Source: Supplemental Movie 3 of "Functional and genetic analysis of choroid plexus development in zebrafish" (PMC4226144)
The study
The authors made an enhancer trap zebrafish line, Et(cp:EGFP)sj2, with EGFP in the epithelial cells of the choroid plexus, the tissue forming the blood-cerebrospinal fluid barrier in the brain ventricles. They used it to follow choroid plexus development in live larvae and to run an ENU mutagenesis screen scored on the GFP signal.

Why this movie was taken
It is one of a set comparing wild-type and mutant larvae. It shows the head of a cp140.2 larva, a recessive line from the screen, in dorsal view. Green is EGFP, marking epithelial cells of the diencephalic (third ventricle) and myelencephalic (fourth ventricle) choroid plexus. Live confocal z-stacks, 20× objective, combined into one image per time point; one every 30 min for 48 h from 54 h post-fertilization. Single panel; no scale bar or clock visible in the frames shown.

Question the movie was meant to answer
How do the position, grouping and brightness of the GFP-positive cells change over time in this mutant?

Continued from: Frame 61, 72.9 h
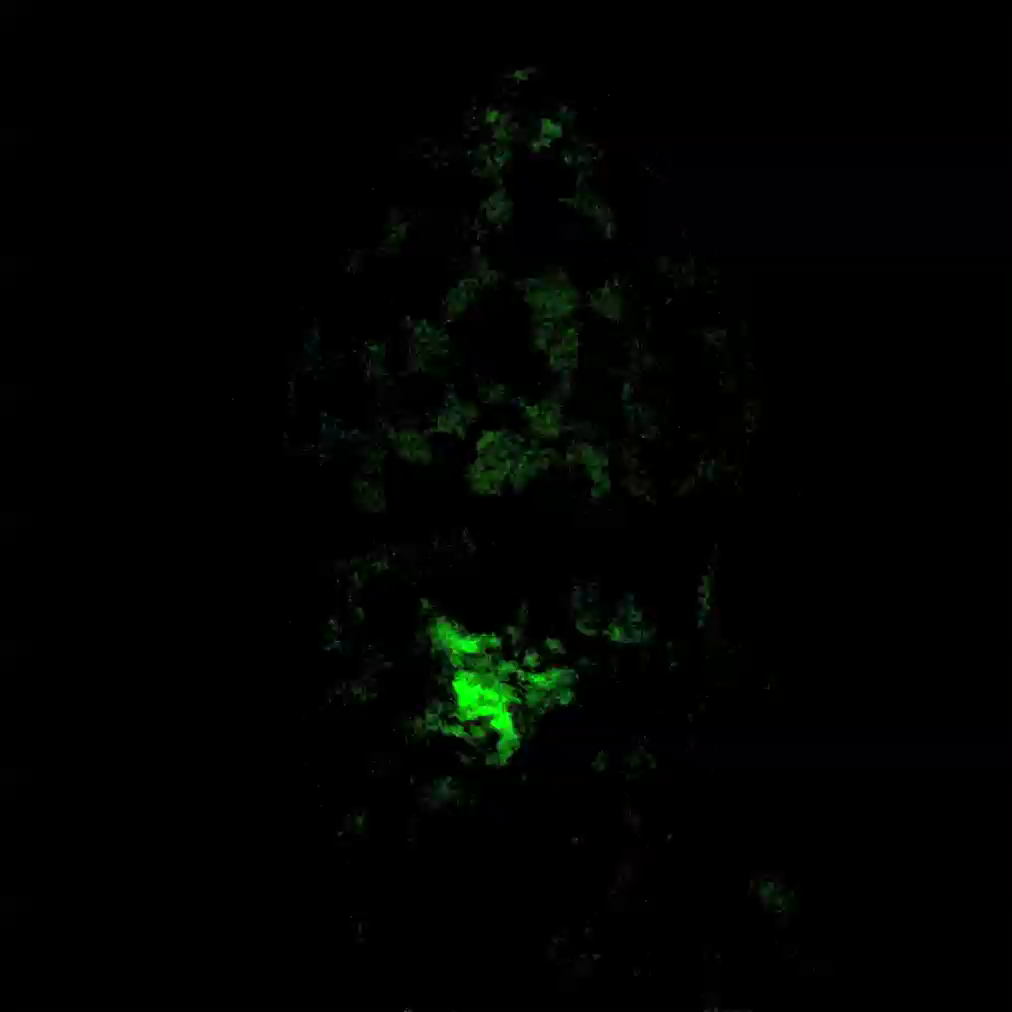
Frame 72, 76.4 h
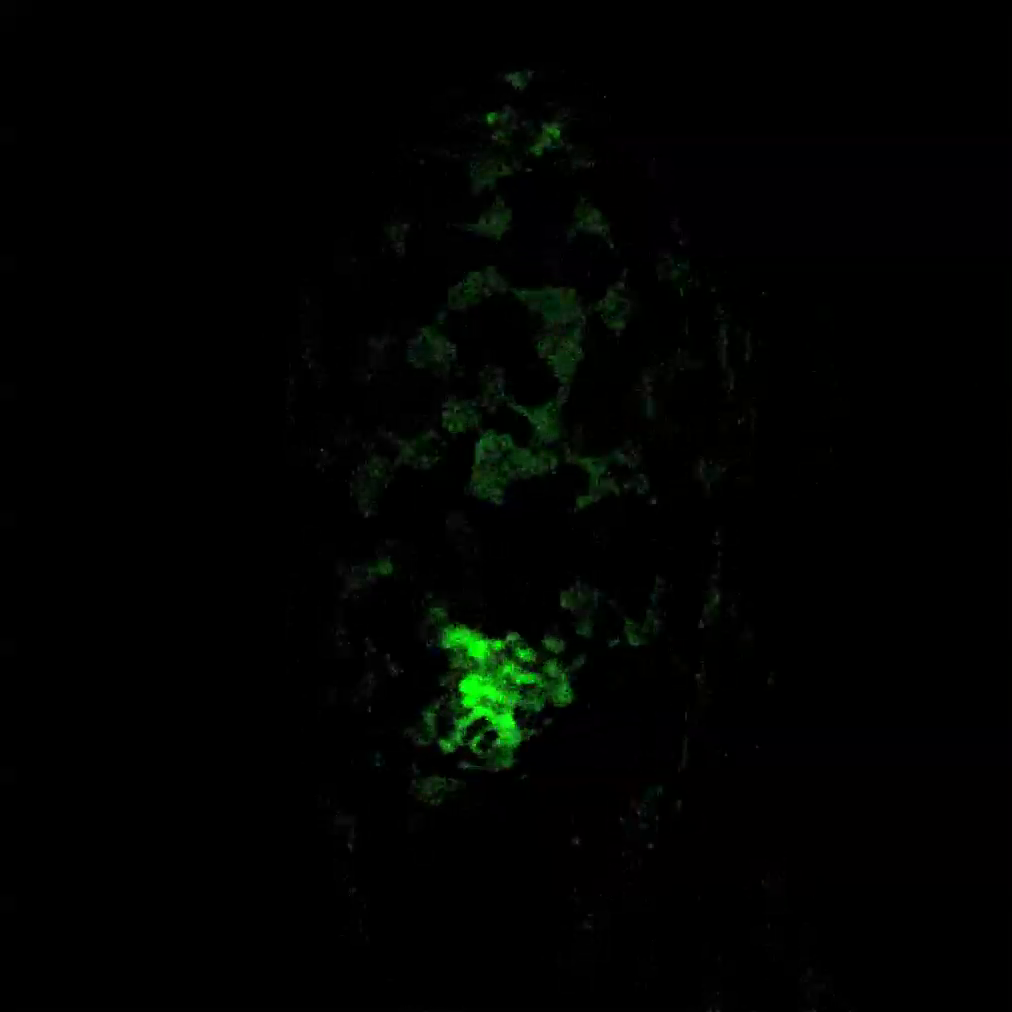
The hindbrain plexus epithelium resumes slow, one-sided gathering and becomes more evenly labelled. The outer end of the front bar draws inward and caudally, while the outer edge of the sparser flank stays in place. Weak patches over the midbrain barely move, so head drift does not explain the bar's inward shift. Middle and sparser-flank cells brighten, mainly after about 75 h, and link the front bar to the core. They are probably accumulating EGFP as they pack, so the earlier asymmetry is lessening.

The rear behaves differently. From about 74 h an unlabelled opening becomes distinct between the bright tail and the rear strand, and by 76.4 h a brighter arc of cells borders it. Cells may be rearranging around a fold or an unlabelled patch of roof, but a pigment cell overhead could also block the signal. Some dim cells still lie outside the arc.

The midbrain patches become sharper-edged and are spread widely between dark gaps. They may be diffuse midbrain fluorescence showing between overlying pigment cells, or pigment autofluorescence; neither the position nor the spread suggests plexus. No distinct diencephalic cluster has appeared.

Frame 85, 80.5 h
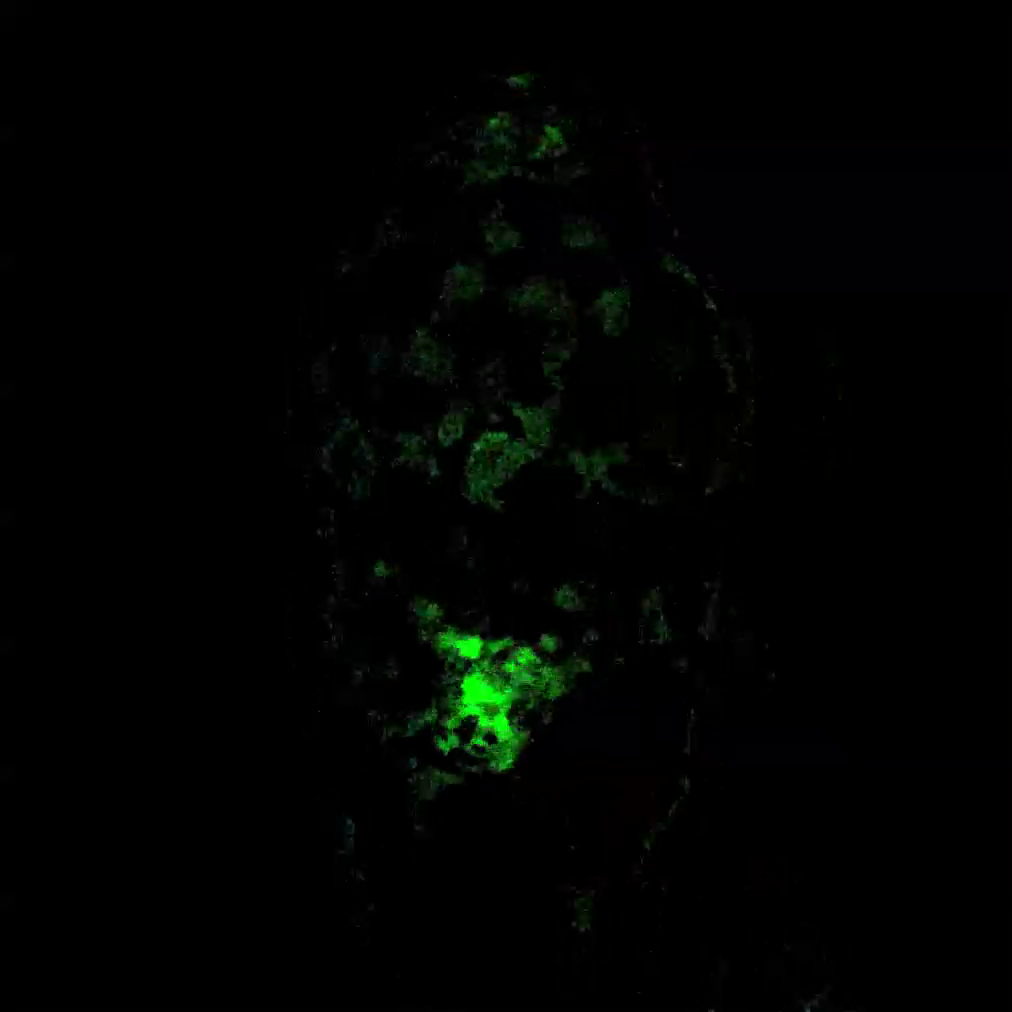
The hindbrain plexus epithelium is consolidating in place, with little further shortening. The front bar and tail tip keep almost the same positions, while the core between them fills into a broader, more uniformly bright mass, mostly by about 78.6 h. Cells there are probably accumulating EGFP or stacking in depth. On the sparser flank, formerly distinct cells blend into a dimmer, continuous sheet without moving clearly inward. The outer end of the front bar dims, leaving its inner cell brightest, and a weakly labelled cell beyond it stays outside the cluster.

At the rear, the opening widens toward the denser side, and a labelled bridge then divides it into separate gaps. Cells are probably rearranging around unlabelled roof or folds; this makes a fixed pigment shadow less likely, though a pigment cell changing shape remains possible.

The midbrain patches dim slightly and fragment without gathering, in keeping with weak tissue fluorescence broken up by superficial pigment cells. No distinct diencephalic cluster appears. In the study's wild-type movie a compact, very bright diencephalic cluster stands on the midline by this age, so its absence here may be a real deficit or delay, although only one larva of each kind is shown.

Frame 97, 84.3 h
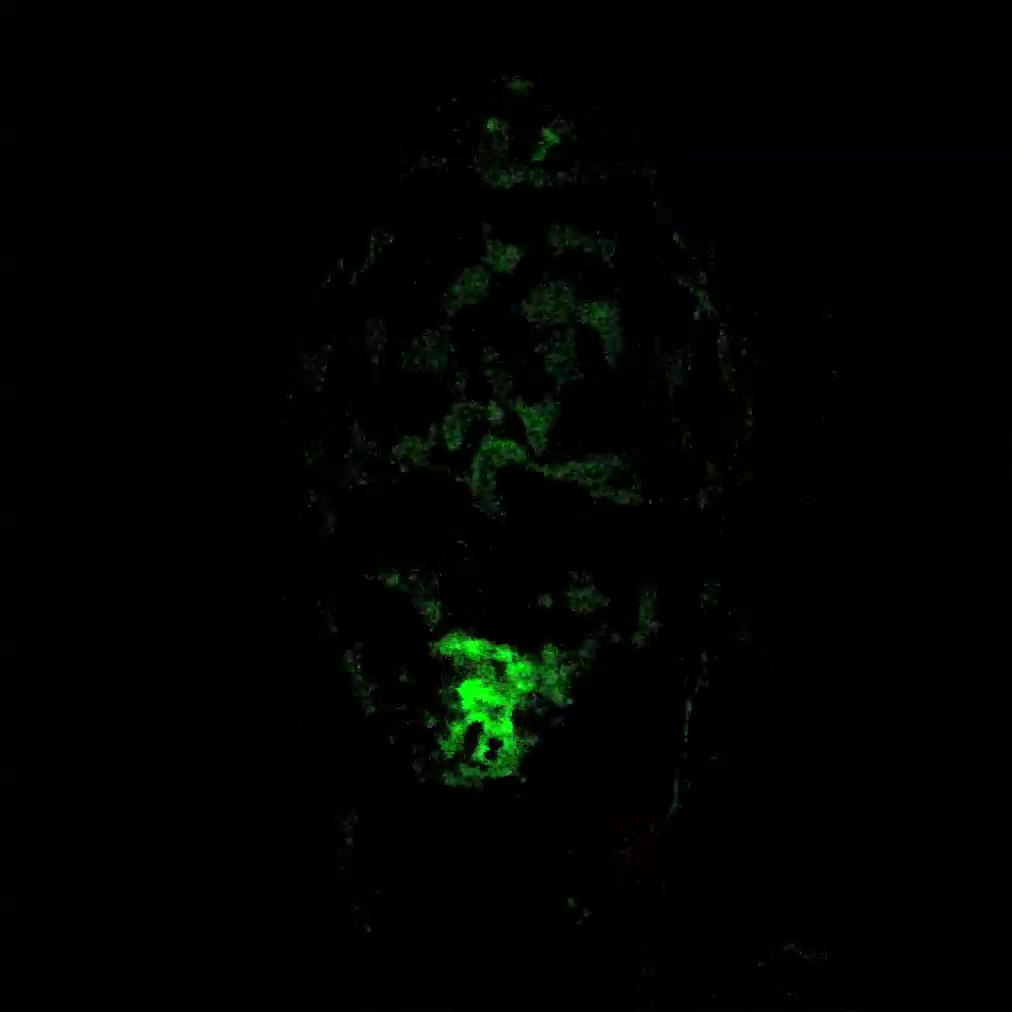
The hindbrain plexus epithelium is knitting into a more continuous sheet while its overall position changes little. The front bar extends toward the sparser flank and, by about 83 h, reaches a brightening cell there that has shifted caudally; the space between bar and core fills with moderate signal. Cells are probably packing closer and still accumulating EGFP, although the bar's formerly brightest cell becomes less dominant, so brightness is not rising everywhere.

At the rear, the arc on the denser side broadens and moves slightly inward. Dim cells behind the cluster, previously separate, shift forward and inward and join the tail from about 83 h, closing the caudal rim around two openings. The denser-side opening lengthens head to tail, which fits tissue rearranging around unlabelled roof or folds, though overlying pigment remains possible.

The outer sparser flank stays dim and broad, so gathering remains incomplete. Patches ahead of the hindbrain change shape without clustering, and no distinct diencephalic plexus appears.

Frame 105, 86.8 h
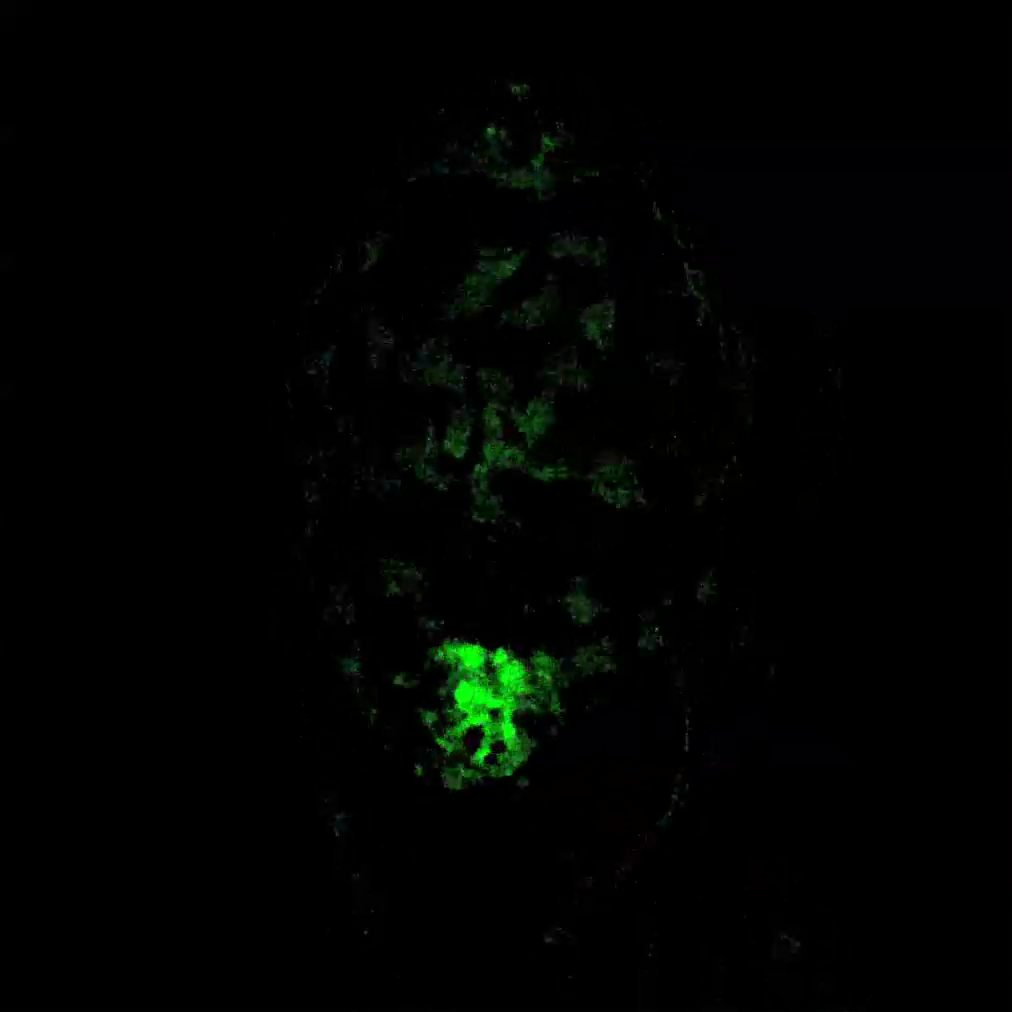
The hindbrain plexus epithelium is remodelling within the cluster more than gathering. From about 85.6 h the front bar resolves into separate bright, rounded units with a notch between them, and the bright core also rounds at its denser-side end. Cells may be losing a stretched, sheet-like form as they pack or bulge into the ventricle, though a small focus change could sharpen them too. The front margin edges caudally while the tail stays nearly in place, and the sparser flank draws in slightly, so compaction continues slowly.

At the rear, the long opening shortens and rounds, while brighter strands border it. The denser-side arc thins and fragments, and the caudal rim breaks up, so the closure I described at 84.3 h was not lasting. These changing outlines favour epithelial rearrangement, without excluding pigment.

The patches ahead of the hindbrain become more separate and irregular, as spreading pigment cells might. No distinct diencephalic plexus appears.

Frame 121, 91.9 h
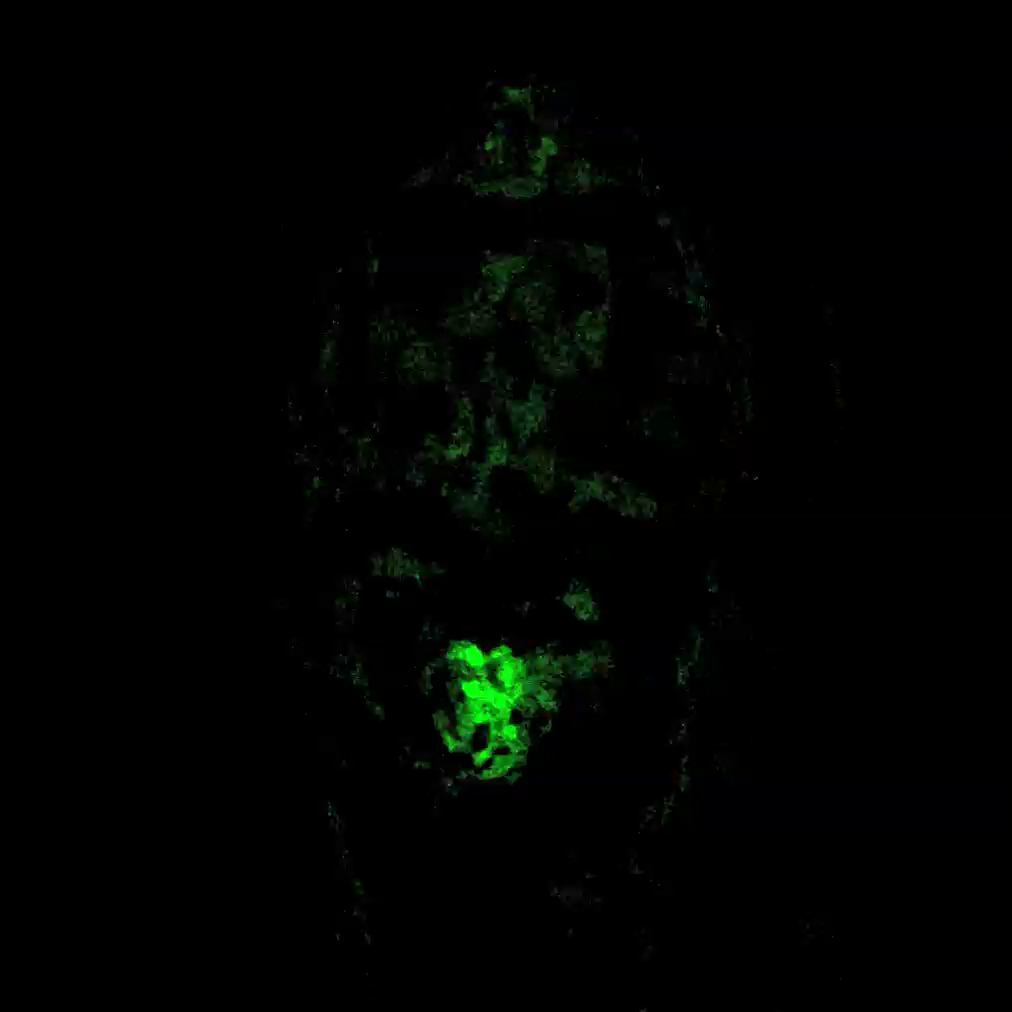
The hindbrain plexus epithelium keeps compacting slowly, with the inward movement now mainly on its denser flank. There the outer end of the front bar and the rounded core cell edge toward the middle, while a faint patch just ahead of the sparser flank barely moves, so head drift is an unlikely cause. The head-tail span changes little. Dim signal behind the tail fades by about 88.4 h, leaving a cleaner caudal margin; those cells may have joined the cluster, lost EGFP or left focus.

At the rear, the opening lengthens again and the denser-side arc re-forms as a distinct strand outside it, so the strand I called fragmenting was not lost. The bright bar on the other side shortens to a rounded cell, consistent with continued epithelial remodelling.

The sparser flank stays dim, and by 90.9 h weak signal links it to the lateral patch. This could be unretracted roof or overlapping pigment. The midbrain patches branch and then blur. Just ahead of them a faint transverse band strengthens across the midline from about 89.5 h, still too dim to call a diencephalic plexus.

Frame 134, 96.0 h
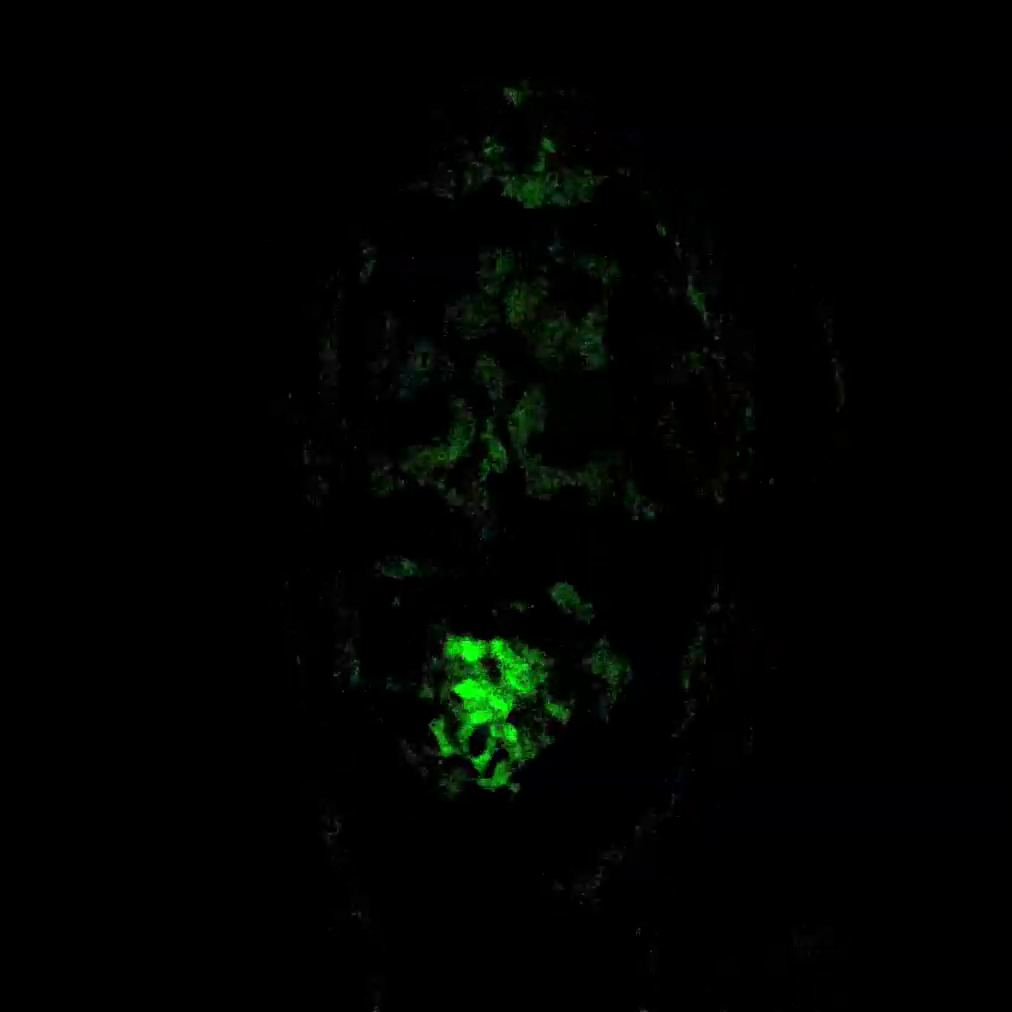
The hindbrain plexus epithelium stops compacting and loosens slightly. The front bar's outer end and the core's denser-side end shift outward, so the inward movement I described at 91.9 h did not last. The bright front cells on the sparser flank also extend outward, and the tail tip lies farther back. Movement in opposing directions argues against simple head drift; ventricle growth may be stretching the roof, though a change in focus or tilt could contribute.

Inside the cluster, the small rear openings become two longer, clearer ones bordered by bright strands, mostly from about 94.7 h, and the gap behind the front margin persists. Cells are probably rearranging around folds or unlabelled roof while staying connected and keeping their EGFP. The weak link to the lateral patch is gone by 96 h, so that patch is less likely to be roof epithelium being drawn in.

Ahead of the midbrain, the faint midline band roughly doubles in signal and thickens into a compact patch by 96 h, while the midbrain signal stays level. It lies where a diencephalic plexus would be expected, so the reporter may be coming on there late and weakly, at about a third of the hindbrain's brightness. Tissue newly uncovered between pigment cells could look the same.

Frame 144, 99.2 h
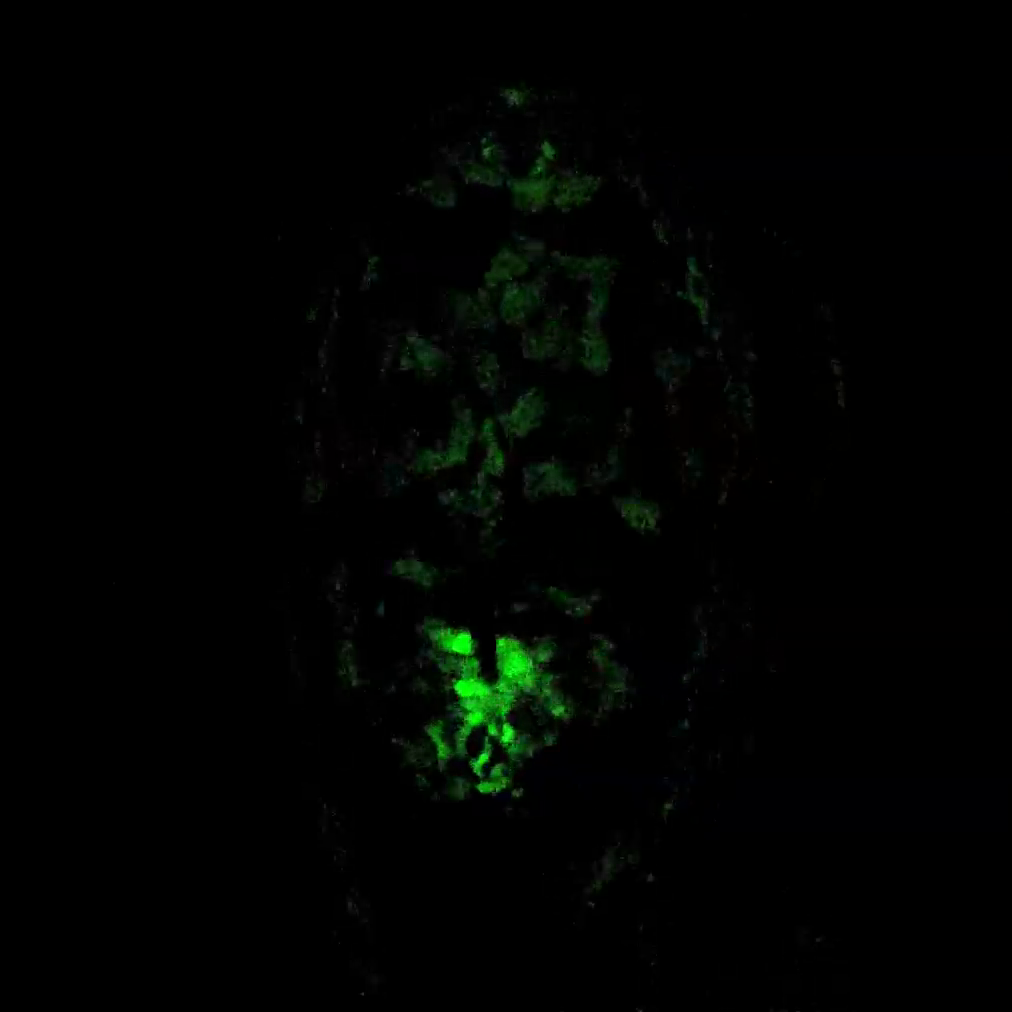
The hindbrain plexus epithelium continues the loosening I described at 96 h, and its front half divides into two lobes. The gap behind the front margin lengthens toward the head. Its last labelled bridge thins by about 97.6 h and is lost by 99.2 h, leaving a cleft. The front bar's bright cell shifts outward and slightly forward as dim signal extends beyond it, while the sparser-flank lobe stays nearly in place and rounds up. This one-sided movement suggests that cells are really separating, probably as the roof stretches or folds along the midline. Pigment overhead could still deepen the cleft, given its straight, dark edges.

Behind it, the core remains joined across the midline but dims centrally, and the denser-side arc weakens too. The cells may be thinning, changing depth or losing some EGFP. The tail stays put, so the cluster is not breaking up as a whole. Midbrain patches separate into blocks. The weak midline patch ahead of them persists without brightening further, a possible but unconfirmed diencephalic plexus.

